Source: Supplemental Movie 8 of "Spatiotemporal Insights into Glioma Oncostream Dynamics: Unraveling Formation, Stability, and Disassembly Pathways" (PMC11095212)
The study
The authors culture cells from a genetically engineered mouse glioma (NPA: NRAS-G12V, p53 knock-down, ATRX knock-down) on laminin-coated glass. They film how the cells arrange and move, and how drugs, calcium chelation and neurotransmitters affect this. "Oncostream" is their term for a bundle of aligned, spindle-like cells.

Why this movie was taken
It is the untreated control for cells given the intracellular calcium chelator BAPTA-AM; glutamate and histamine are also compared with untreated cells. The glioma cells express GFP (green), which marks the cells and is not an activity sensor. Single-panel confocal time-lapse with a 20X lens, one image about every 10 min for about 16 h. Field about 425 x 425 µm (0.415 µm per pixel at the original 1024 x 1024 pixels). No clock or scale bar is visible in the two frames supplied.

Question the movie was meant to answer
Without any drug, how are the glioma cells shaped, arranged and moving over about 16 h, and does this change?

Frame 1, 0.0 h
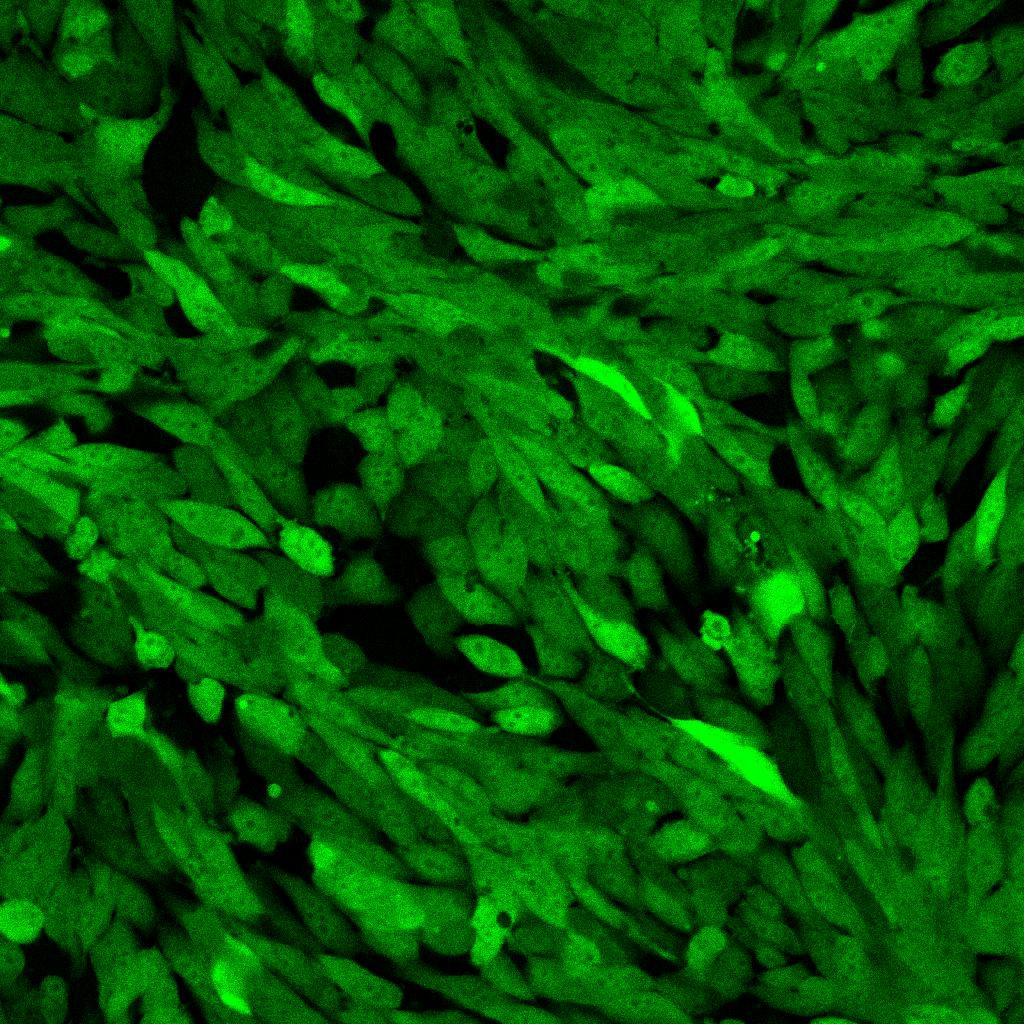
These mouse glioma cells, driven by mutant NRAS with p53 and ATRX knocked down, form a nearly confluent sheet on laminin. In other work, such cells grip laminin through integrins and crawl by actin polymerization and myosin contraction. Crowded spindle-shaped cells tend to align because elongated neighbours restrict one another's turning, and intracellular calcium can tune contractility and adhesion turnover. This untreated culture shows what shape, order and movement look like with calcium signalling intact, the baseline for BAPTA-AM, glutamate and histamine. GFP only marks the cells, so the few very bright ones probably express more of it; they are not reporting calcium.

At the start the population is already organized, but only locally. Many cells are spindles roughly 40–60 µm long, packed side by side in oncostream-like bundles. The bundles' axes differ: nearly parallel rows in the upper right, oblique ones through the middle, steeper ones at lower right. Between them, near the central cell-free gaps, cells are shorter, rounder and less aligned. One bright spindle extends a thin process between its neighbours, consistent with a polarized, possibly migrating cell. A few compact round cells could be dividing or dying, and fragments beside one bright cell suggest some death. A single frame cannot show direction or speed of movement.

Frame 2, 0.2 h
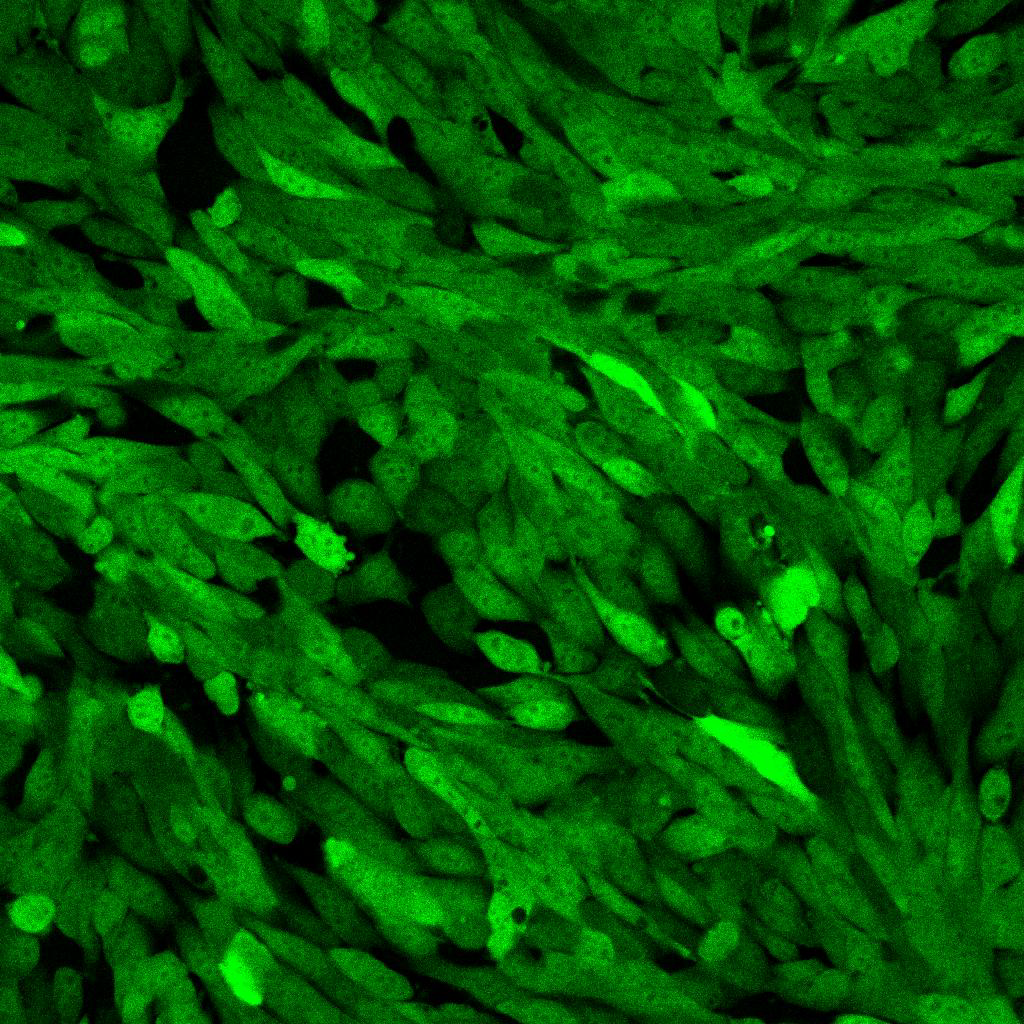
Over these first ten minutes the glioma cells keep their bundles and change mainly at individual cell edges. Nearly all cells are displaced together by the same small amount, across bundles with different axes, so this is most likely stage drift, not collective migration. With that discounted, neighbours barely exchange places and the bundle axes and central gaps persist. Order is therefore stable on this timescale, probably because adhesions and crowding hold each cell's axis.

Cell surfaces remodel faster. The bright, compact cell left of the central gap now carries small rounded knobs, which look like blebs: actomyosin pressure pushing membrane off the cortex. These occur in dying, dividing and some migrating cells, so its fate is open. The lumpy round cell beside the brightest rounded cell has become smooth, with a dark, possibly vacuolar, centre. One bright spindle has lost most of its side branch, probably through retraction, although a slight focus change could contribute.

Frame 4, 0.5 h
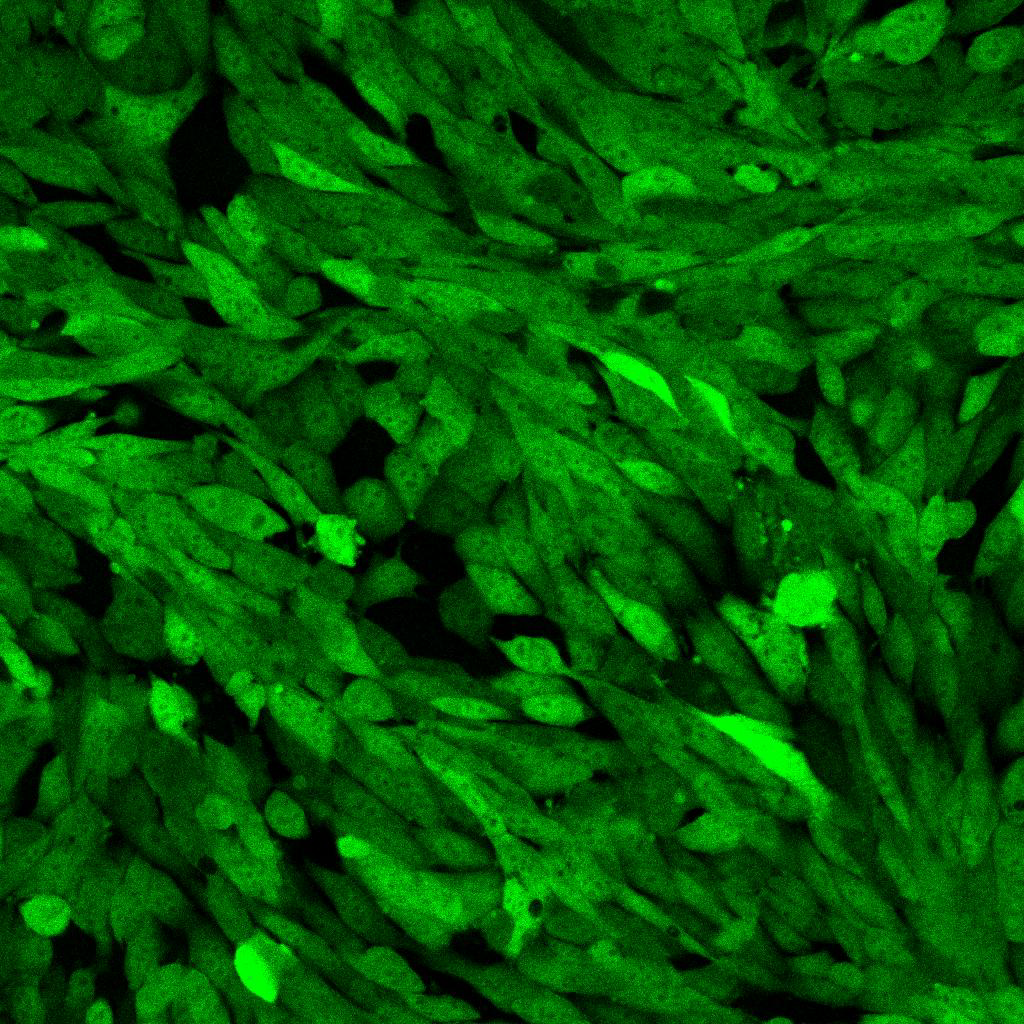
The bundles hold while cells bordering the gaps keep changing shape, so the fast activity is in individual cortices and adhesions, not in collective rearrangement. The shared drift continues; apart from it, neighbours and bundle axes stay essentially in place.

The blebbing cell left of the central gap loses most of its knobs, then regrows them on several sides within about ten minutes. Blebs that retract and return suggest an active actomyosin cortex that heals and ruptures repeatedly, which still fits apoptosis, division or amoeboid-like behaviour.

Around the lower-left gap, two compact round cells become angular, then tapered with pointed ends. They are probably respreading by protruding and rebuilding laminin adhesions, although tapering alone does not settle their fate. Near the upper-right edge, another cell does the opposite, pulling in its extensions to become oval.

The vacuolar sphere beside the brightest rounded cell shrinks and disappears into a grainy, tapered cell beneath it, so it may have been a large bleb of that cell, not a separate cell; a focus change could contribute.

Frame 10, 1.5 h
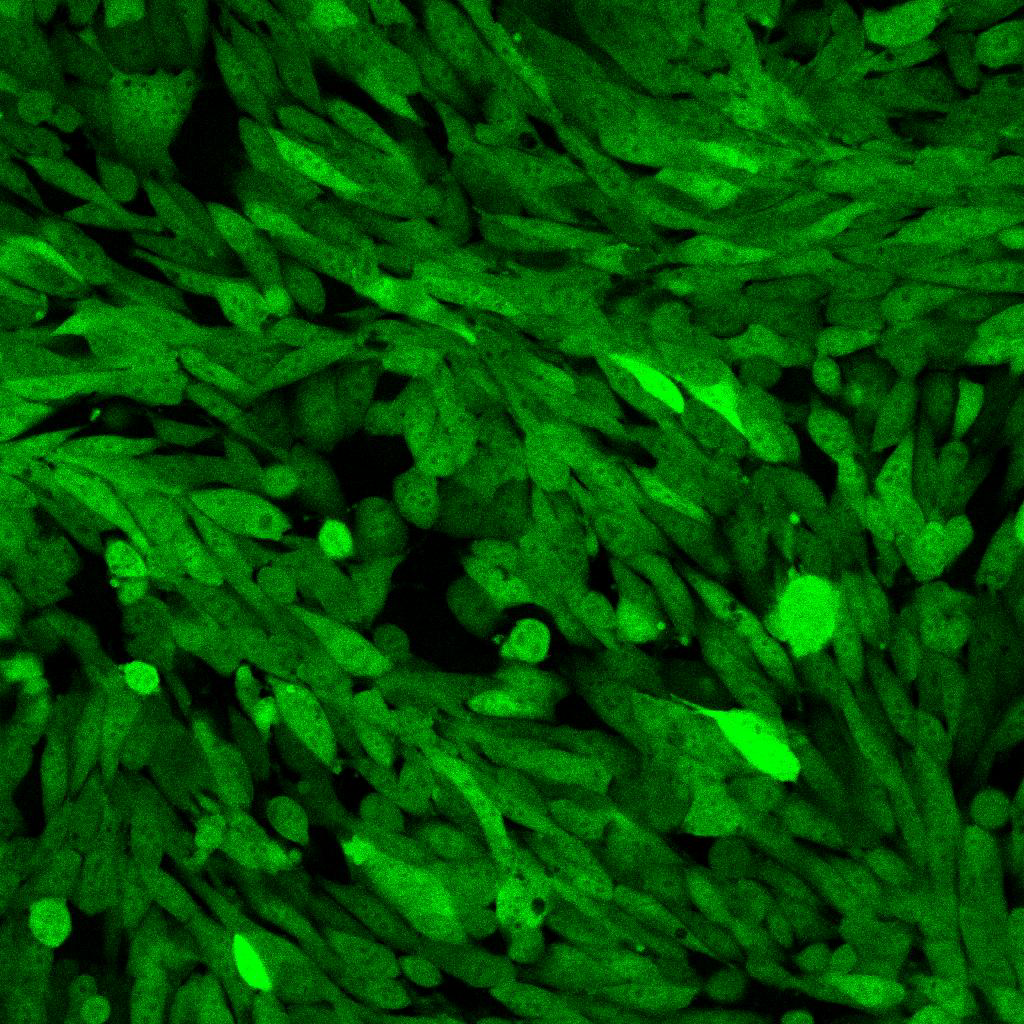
The bundles keep their axes over this hour, while cells around the central gaps round up and let go of their neighbours. The gaps widen, and the two lower ones merge as bordering cells pull back, so local loss of spreading is opening the sheet.

A spindle at the lower gap's edge draws in both ends within about 20–30 minutes and stays a plump sphere. That would fit mitotic rounding, in which adhesions disassemble and the cortex stiffens, but also detachment or early death; no division is visible. The blebbing cell becomes smooth and shrinks from roughly 19 to 14 µm without dividing, with small fragments nearby. Loss of its footing on laminin would make it round and small in this plane, and early death would look the same, so its fate is open.

One lower-left cell that had tapered becomes compact and round again in the last ten minutes, so that recovery was temporary.

Within a bundle, the brightest spindle withdraws one end and extends a thin process from the other along its axis, consistent with guided crawling.

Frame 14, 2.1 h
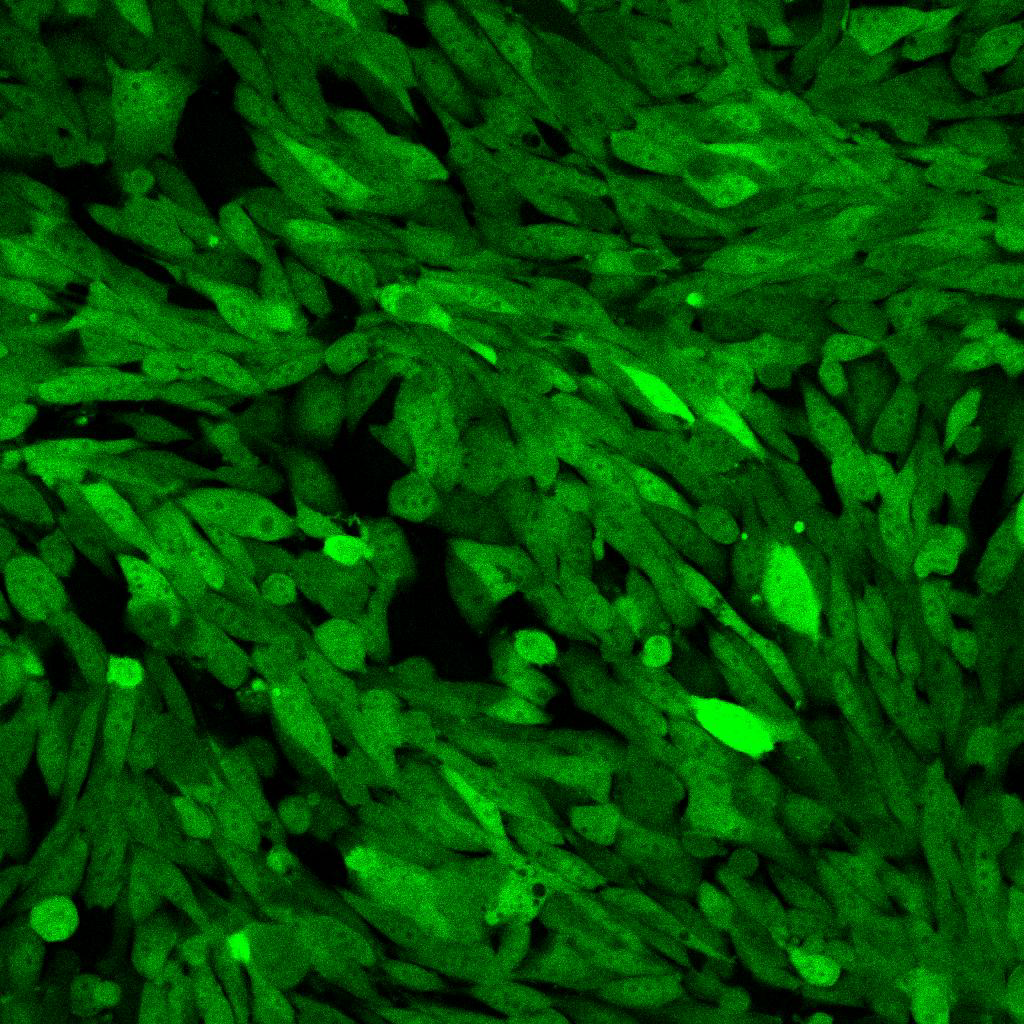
The glioma cells now move along their bundles without changing the bundles' axes, and the traffic runs both ways. The brightest spindle first draws in its thin leading process, becoming a compact lens, and its body shifts roughly 10 µm the same way. Two bright spindles nearby slide about 5–10 µm in the opposite direction, so shared drift cannot explain both movements. Alignment probably guides the track without fixing direction.

The large, brightest rounded cell above it tapers within about ten minutes along its neighbours' axis. It is probably regaining adhesion and polarity, with crowding setting its orientation.

Gap edges remain unsettled. The plump sphere at the lower gap still has not divided, so mitosis remains unproven. A lower-left cell that had earlier tapered breaks into a cluster of beads that then dwindles, as in apoptosis. The formerly blebbing cell flattens and acquires ragged projections; respreading or fragmentation would both fit. Just left of the central gap, a spindle about 36 µm long shortens to a plump oval roughly 20 µm across, its role in division, detachment or death not yet clear.

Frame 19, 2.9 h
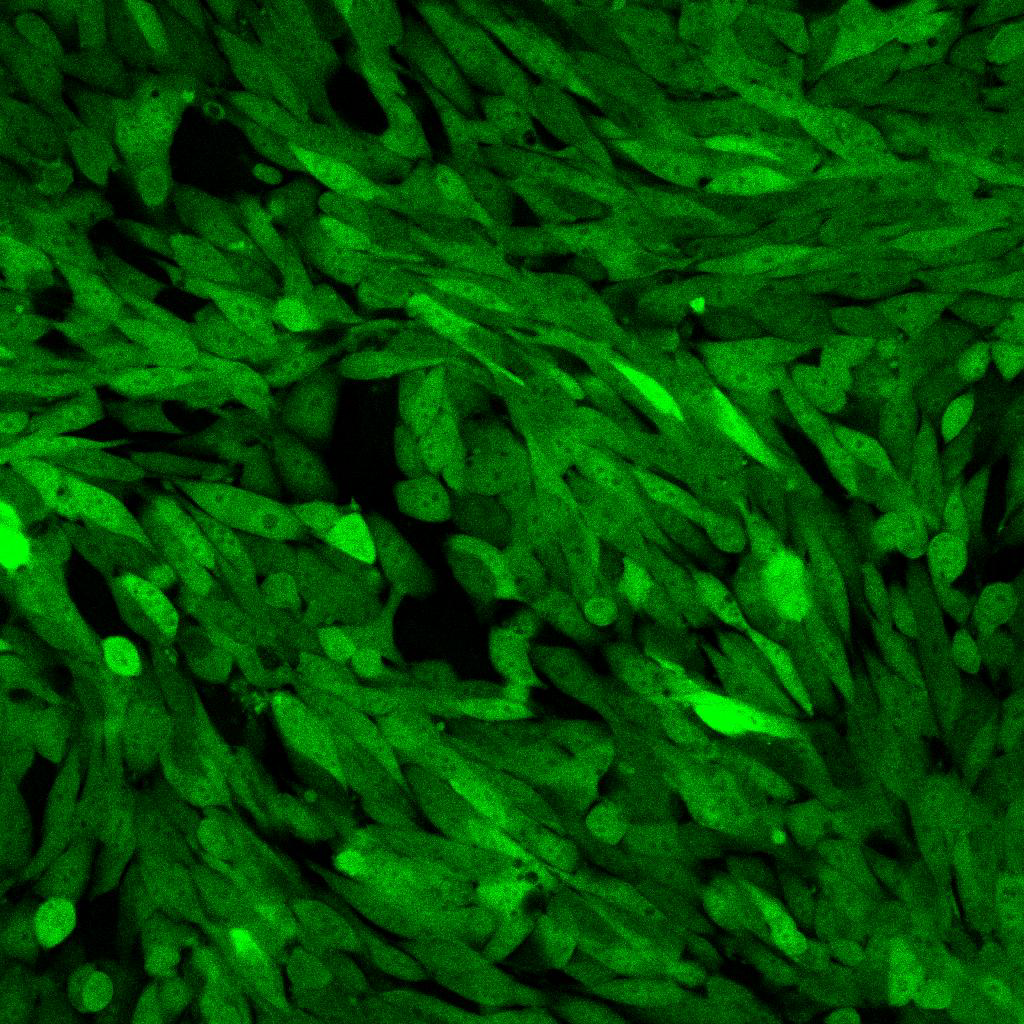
The bundles still hold their axes while one cell divides and loosely attached cells either fragment or rebuild their spindle shape. Just left of the central gap, the spindle that had rounded stays an oval for about half an hour; by 2.7 h two equally bright spheres, each about 12 µm across, lie side by side in its place. Ten minutes later both are flattening and tapering, so this is most likely mitosis: adhesion is lost, the cell rounds and splits, and both daughters regrip the laminin.

The plump sphere at the lower gap erupts into a grape-like cluster within about ten minutes and then nearly vanishes. That favours apoptosis, in which strong cortical contraction divides the cell into fragments.

The formerly blebbing cell beside the central gap loses its ragged fringe and grows into a smooth wedge, probably regaining its grip on laminin. The brightest, lens-shaped cell draws out tapering ends along its neighbours' axis, supporting guided repolarization. The large bright cell above it does the reverse and becomes blunt and rounded.

Two bright spindles in one bundle move apart by roughly 8 µm along its axis, so traffic stays bidirectional. A rounded gap opens among the upper cells, probably through retraction.

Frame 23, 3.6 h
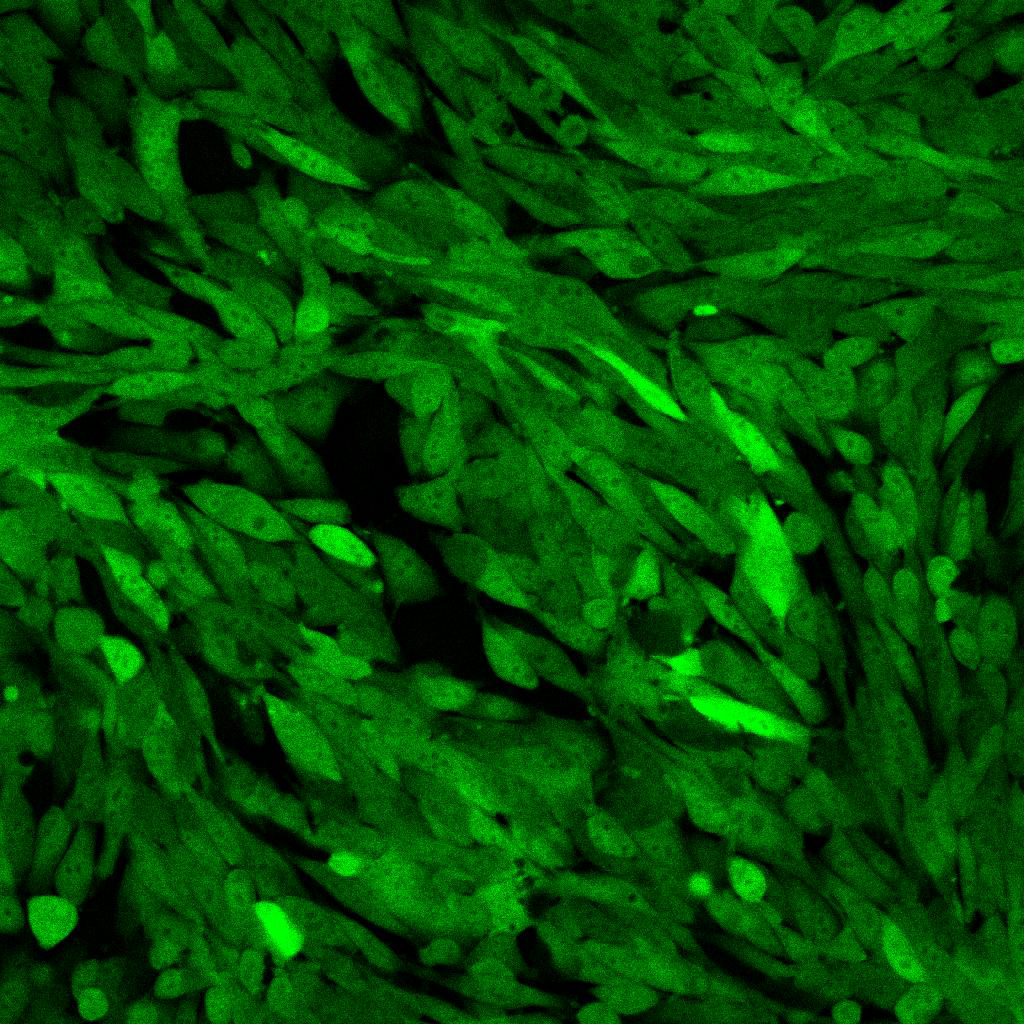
The glioma cells now mostly rebuild spindle shape, with repolarization outpacing visible death while the bundles hold their axes. The two new daughter cells left of the central gap elongate side by side along their neighbours' axis within about 50 minutes of appearing, so dividing cells re-enter the existing order quickly. The formerly blebbing cell changes from a wedge to a smooth ellipse aligned with its neighbours, so it survived. The large bright cell that had become blunt draws out pointed ends again, so its rounding was temporary. The brightest lens-shaped cell slims along the bundle axis, and a second bright, wedge-shaped body comes into view at its upper end. Crowding and renewed laminin adhesion probably guide these changes.

Gap edges are remodelled both ways. A spindle spreads into the recently opened upper gap and partly fills it. Left of the central gap, a cell extends a finger-like process out of the horizontal bundle within about ten minutes; it then thickens, so a cell can break rank where there is free space. Beneath that bundle, pointed ends pull back and another gap enlarges.

At lower right, one spindle rounds up with a small bright body beside it; mitosis, detachment and early death remain possible.

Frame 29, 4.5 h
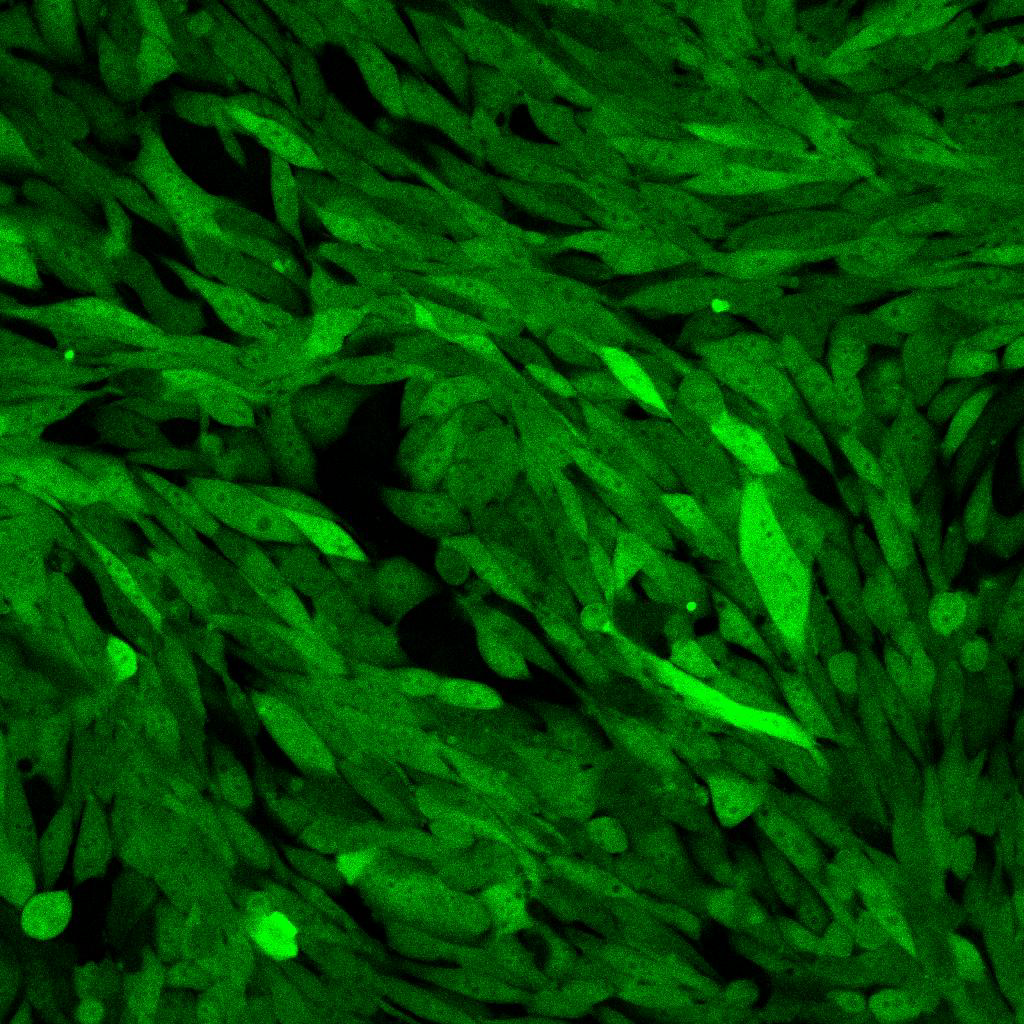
The glioma cells mostly lengthen along their neighbours' axes, so guided repolarization continues within bundles that keep their orientation. The brightest lens-shaped cell and the bright wedge at its upper end run together into one strand within about ten minutes, and by 4.5 h the strand is about 100 µm long. The sudden joining suggests two bright cells lining up end to end, perhaps overlapping, more than one cell stretching, though a single plane cannot separate them. The large bright spindle above it smooths its ragged edges and lengthens, while the formerly blebbing cell becomes fully pointed. Protrusion and new laminin adhesions probably drive this.

The rounded lower-right cell stays spherical for about 40 minutes while the small body beside it disappears, then spreads into a wedge within about 20 minutes. It neither divides nor dies visibly, so temporary detachment fits best.

Elongation is not universal. The bright spindle above the central gap shortens by about a quarter, a two-lobed cell at the right becomes a sphere, and the very bright lower-left cell grows a knobby, bleb-like outline. The upper-left gap widens as a bordering spindle slides about 20 µm.

